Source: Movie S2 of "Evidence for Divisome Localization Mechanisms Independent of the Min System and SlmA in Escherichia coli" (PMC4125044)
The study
The authors use quantitative fluorescence imaging of slow-growing E. coli to ask what positions the division machinery when two known positioning systems, the Min system and the nucleoid occlusion factor SlmA, are removed.

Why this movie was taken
It is one of two time-lapse examples of ΔslmA Δmin double mutant cells followed through one cell cycle (probably strain WD1, named for the companion movie). Green is ZipA-GFP, a label for the Z-ring, the ring-like structure that starts cell division. Red is MatP-mCherry, a label for the Ter macrodomain, the chromosome region around the replication terminus. Grey is phase contrast, showing the cell outline. All are overlaid in a single panel, so overlapping green and red looks yellow. Cells grow under M9 minimal agar at 28°C; doubling time is about 120 min. There are 16 frames, with a printed clock from 0 to 120 min (about 8 min apart if evenly spaced). Scale bar 2 µm.

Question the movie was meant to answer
Where are the Z-ring label and the Ter label during a cell cycle, and how do their positions compare over time?

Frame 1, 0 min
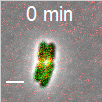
These are slow-growing *E. coli* stripped of two systems that normally keep division at midcell. In wild-type cells, the Min proteins block FtsZ assembly near the poles, and SlmA blocks it over the nucleoid. FtsZ filaments, tethered to the inner membrane partly by ZipA, form the Z-ring that recruits the septum-building machinery. MatP binds matS sites across the Ter macrodomain and, in other work, links it to the ring through ZapB and ZapA (PMC4396457). ZipA-GFP and MatP-mCherry therefore let us ask whether the terminus region and the ring keep company without Min and SlmA, though co-location alone would not show which positions which.

The group is probably four short cells, two side-by-side pairs at the end of division: clefts at both ends separate neighbours, and a waist with a bright gap at its centre marks where sisters meet. Three cells are about 2 µm long and the lower one on the other flank is nearer 2.8 µm, suiting newborns of slightly unequal size, but the frame cannot show whether every septum has closed. MatP is enriched on both sides of this junction, so sister Ter regions probably lie near the new poles. ZipA overlaps it there, perhaps left from the old rings, while the rest spreads through the cell bodies, as expected for membrane ZipA not in a ring. No new ring is distinguishable in the cell interiors.

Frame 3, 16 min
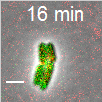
The daughters are finishing separation and settling into early growth, with no new ring yet distinguishable. The single bright gap where the four cells met splits by 8 min into two smaller gaps, because the new pole of the upper cell on the notched flank has slipped between the lower two and now touches the lower cell diagonally opposite. The junction becomes lopsided as a result, with a notch on one flank and a bulge on the other. Sister poles that shift past each other so early are probably already separated or nearly so. The cells' outline area grows by about 10%, as expected for a 120-min doubling, so elongation is normal; the group gains only about 4% end to end because the poles slide and the row bends.

ZipA no longer stands out as strongly at the junction and appears more evenly spread through the cell bodies. This fits old rings disassembling and leaving ZipA in the membrane, although display scaling could contribute. MatP remains enriched near the junction, most clearly in the upper cell on the bulging flank, so most Ter regions probably still lie near new poles. A consistent move toward midcell cannot be resolved through the noise.

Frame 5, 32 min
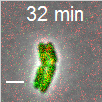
The cells are still in early growth, and their Ter regions may be starting to leave the new poles. In slow-growing *E. coli*, Ter sits at the nucleoid edge near the new pole after birth and later moves to the nucleoid centre (PMC4396457). At 24 min MatP is still concentrated near the junction, most strongly in the upper cell on the bulging flank. By 32 min that polar patch is weaker and overlaps ZipA, while MatP appears farther into other cells. The shift is clearest in the lower bulging-flank cell, the longest of the four, where MatP now peaks just short of the middle; its lower neighbour still holds MatP in the new-pole half. This is one noisy frame, so the inward move remains tentative; photobleaching or a focus change could also weaken the patch.

ZipA forms no persistent band across any cell, so Z-rings have probably not reassembled, and which label reaches midcell first is still open. Outline area grows by about 12% and the group lengthens about 8% end to end. It bows further at the junction, as expected if elongating cells remain pressed or stuck together and buckle where their poles meet.

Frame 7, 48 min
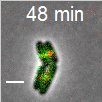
The Ter regions have now gathered near midcell, and ZipA is beginning to collect beside them, probably as new Z-rings assemble. This strengthens the tentative inward shift of Ter. By 40 min the upper cell on the notched flank has a MatP patch just past its middle with a weaker ZipA rise already at the same place, while its neighbour shows no clear midcell peak of either label. By 48 min that neighbour has a compact central MatP focus and ZipA at the same level, so a ZipA band crosses the upper pair. In these two cells the labels reach midcell within the same 8-min step, and their order is unresolved.

In the lower pair, both labels are enriched near midcell at 40 min. In the notched-flank cell MatP then holds its place at 48 min while the ZipA rise fades, so Ter is steadier than the ring there, perhaps because early FtsZ assemblies come and go. In other slow-growing cells, such transient assemblies precede the stable ring (PMC9426451). Some of the sharpening comes from changed display scaling, but the central placement within cells does not. Without Min and SlmA, ring assembly still favours midcell near Ter, consistent with a MatP–ZapB–ZapA link without proving it. No constriction is visible.

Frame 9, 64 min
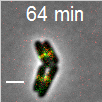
The cells are consolidating their midcell Z-rings, with the Ter region held at the same level. In the upper cell on the notched flank, ZipA is brightest at the two side walls with MatP between them by 56 min, and this arrangement persists at 64 min. A membrane-bound ring seen from the side would look like this around a central chromosome region, although the inner spot could include ZipA from the touching neighbour.

The lower pair now also carries ZipA at midcell in both cells at 56 and 64 min, next to MatP. The notched-flank cell, whose ZipA had faded at 48 min, has regained it, so all four cells now have a ring label. The ZipA spots in the lower pair still vary in strength between time points, so those rings may be less mature. ZipA dims elsewhere in the bodies, as recruitment into rings would predict; bleaching or rescaling could add to this. MatP in the upper bulging-flank cell broadens at 56 min but is compact again at 64 min, so its Ter region shows no lasting separation.

Outline area and end-to-end length both grow by about 8%, the bend sharpens, and the lower cells bow apart, probably under growth pressure. No midcell constriction is visible.

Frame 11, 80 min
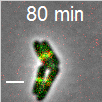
The Z-rings are maturing in all four cells, and the strongest change is in the lower cell on the notched flank. It has carried ZipA near its middle since 56 min, and by 80 min this condenses into a bright compact band across most of its width. FtsZ filaments there have probably gathered into a more coherent ring. MatP still lies at that level, though it looks weak beside the bright ZipA. Its neighbour keeps a smaller ZipA patch near midcell at 72 and 80 min; at 80 min its main MatP focus lies about 0.3 µm to the old-pole side, a small offset that one noisy frame cannot separate from Ter loosening.

In the upper pair, ZipA and MatP remain together in a band across both cells, so ring and Ter have stayed close for about half an hour without Min or SlmA. ZipA looks brighter again throughout the bodies at 72 and 80 min, so the earlier dimming probably reflected display scaling more than recruitment.

The group grows about 7%, and the gap between the lower cells widens. The notched-flank lower cell develops a shallow dip of about 0.1 µm in its outer wall at the ring by 80 min. That could be the first constriction, although bowing of the cell could produce part of it.

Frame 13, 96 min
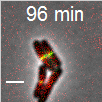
Constriction is starting at the rings. In the upper pair ZipA narrows from a broad, patchy band at 80 min to a thin line straight across both cells by 96 min, brightest once in each cell, so two condensed rings lie side by side. The pale line between these cells brightens at ring level and the bulging-flank cell's outer wall begins to dip there, so the septa are probably beginning to draw the walls in. MatP still overlaps this line, but more of it now lies to either side. That could be Ter loosening or duplicated Ter regions beginning to part; in other work sister ter loci separate after early division proteins have assembled at midcell (PMC7394560). MatP noise has also risen outside the cells, so some of the spread is contrast scaling.

In the notched-flank lower cell, the ZipA band shrinks to a small spot with MatP beside it. The dip in its outer wall doubles to about 0.2 µm and the cell starts to kink at the ring, so it leads, though bending adds to the dip. Its neighbour also gains a dip of about 0.1 µm near midcell by 88–96 min. ZipA there is weak at 88 min and not distinguishable at 96 min, so a ring is probably present but too faint to display after bleaching. The lower cells continue to lengthen and bow apart.

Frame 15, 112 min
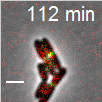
Division is now advanced, with each cell on its own schedule. The lower cell on the notched flank leads: its ZipA is a small spot at a narrowed waist at 104 min, with MatP on both sides, and by 112 min the spot is gone. Its two halves fold steadily at the waist, with the kink growing from about 15° at 96 min to 30° and then 44°. This supports the earlier suspicion of constriction. The ring has probably closed and disassembled, with duplicated Ter regions passing to each daughter, though phase contrast cannot prove the septum is sealed.

In the upper pair, the line breaks into separate ZipA spots, one per cell, by 104 min, and the pale gap between the cells at ring level widens, as expected if both are constricting. The notched-flank cell then loses its spot by 112 min, with only weak ZipA along its body and a gap or notch on each side of its ring site. Its neighbour keeps a compact ring overlapping MatP.

The other lower cell's ring reappears as a small ZipA spot at 104 min and brightens by 112 min, at the same midcell site where it was seen before and where its wall is indented. It is behind its neighbour but already constricting. MatP lies on and around this site, so ring and Ter remain together late in the cycle without Min or SlmA.

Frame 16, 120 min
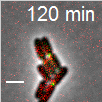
The two halves of the first cell to lose its ring keep folding at the waist, and the kink reaches about 60°. The daughter nearer the upper pair presses against its neighbours, closing the bright gap between the lower cells and opening a notch on the outer flank. The fold has grown at a fairly even pace of about 15° every 8 min, so growth pressure acting on a thin waist explains it well. It strengthens the case for a nearly complete division, but does not show when the septum sealed.

The other lower cell's ZipA condenses to a small bright spot with MatP close by on both sides, and its wall indentation deepens slightly, probably as the ring constricts and duplicated Ter regions part. In the upper pair, the bulging-flank cell still has compact ZipA, and the dip in its outer wall roughly doubles to about 0.2 µm, so it is constricting too; MatP still touches the ring but extends to one side. Its partner regains no ring and has a gap or notch on each side of its ring site, consistent with late or completed division.

Over 120 min the group's area nearly doubles, even with the lowest cell partly outside the view, so this is about one generation. Rings assembled near Ter and stayed close until constriction without Min or SlmA. That supports a Ter-linked cue, but does not prove it.

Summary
These *E. coli* cells place their division rings near midcell without Min or SlmA, and Ter lies nearby. FtsZ filaments, anchored partly by ZipA, form the ring that directs septum building; MatP marks Ter and, in other work, links it to the ring through ZapB and ZapA (PMC4396457). At 0 min four probable newborns, about 2–2.8 µm long, lie as two side-by-side pairs, with MatP near the junction, probably at the new poles. To about 32 min, ZipA is spread through the bodies without a lasting ring. MatP gathers near midcell around 40–48 min, and ZipA collects there, reaching all four cells by 56 min. The bands sharpen in the upper pair into a thin line by 96 min and are patchier in the lower pair. Constriction starts at about 80 min in the notched-flank lower cell and by 88–96 min in at least two others. That first cell loses its ZipA spot by 112 min, and its halves fold steadily at the waist from about 96 min. The notched-flank upper cell also loses its ring by 112 min; the other two still have compact ZipA in indented walls at 120 min. Group area nearly doubles, so this is about one generation.

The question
Partly answered. Ring and Ter labels share the midcell region for much of the cycle, in all four cells at 56–80 min and most clearly in the upper pair at 48–96 min. Before that, MatP lies near the junction (0–24 min) while no new ring is visible. Order is mostly unresolved at 8-min steps: in each upper cell both labels are first clear at midcell in the same frame. In the notched-flank lower cell MatP holds midcell at 40–48 min before ZipA becomes stable at 56 min, which fits the group's later account that rings form shortly after Ter reaches the nucleoid centre (PMC4396457). Late on, MatP spreads or lies on both sides of ZipA (96–120 min), consistent with Ter separating during constriction. Noise, changing display scaling and touching cells limit precision, and the companion Movie S1 file shows these same four cells, so it adds no independent example. Co-location supports a Ter-linked cue but cannot show that Ter positions the ring.

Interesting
1. No polar ring or minicell is visible, although Min loss commonly yields minicells. Slow growth, with little surplus FtsZ, may favour one central site; a longer mutant cell in the companion movie builds several bands along its length, so cell length may matter too. The absence is fairly clear here, but four cells are few. Test: count minicells and rings per cell across growth rates, lengths and FtsZ levels, with and without MatP.

2. The cells assemble rings almost together (40–56 min) but finish out of step: two have lost their rings by 112 min, and two still hold them at 120 min. The pace of constriction or Ter separation may vary between relatives. The asynchrony is fairly certain, its cause unknown. Test: track many lineages with replisome and septum-synthesis markers.

3. The notched-flank lower cell begins to fold at its waist by about 96 min, while a ZipA spot is still there, and goes on folding after the spot is gone. A thinning waist may bend under growth pressure before the daughters separate, so pivoting need not mark septum closure. ZipA loss may be a late marker, since FtsZ is reported to leave the septum before ZipA (PMC5256927), but bleaching could hide ZipA. Test: faster imaging with a late divisome marker, a membrane dye and a cytoplasmic photobleaching test of compartment closure.

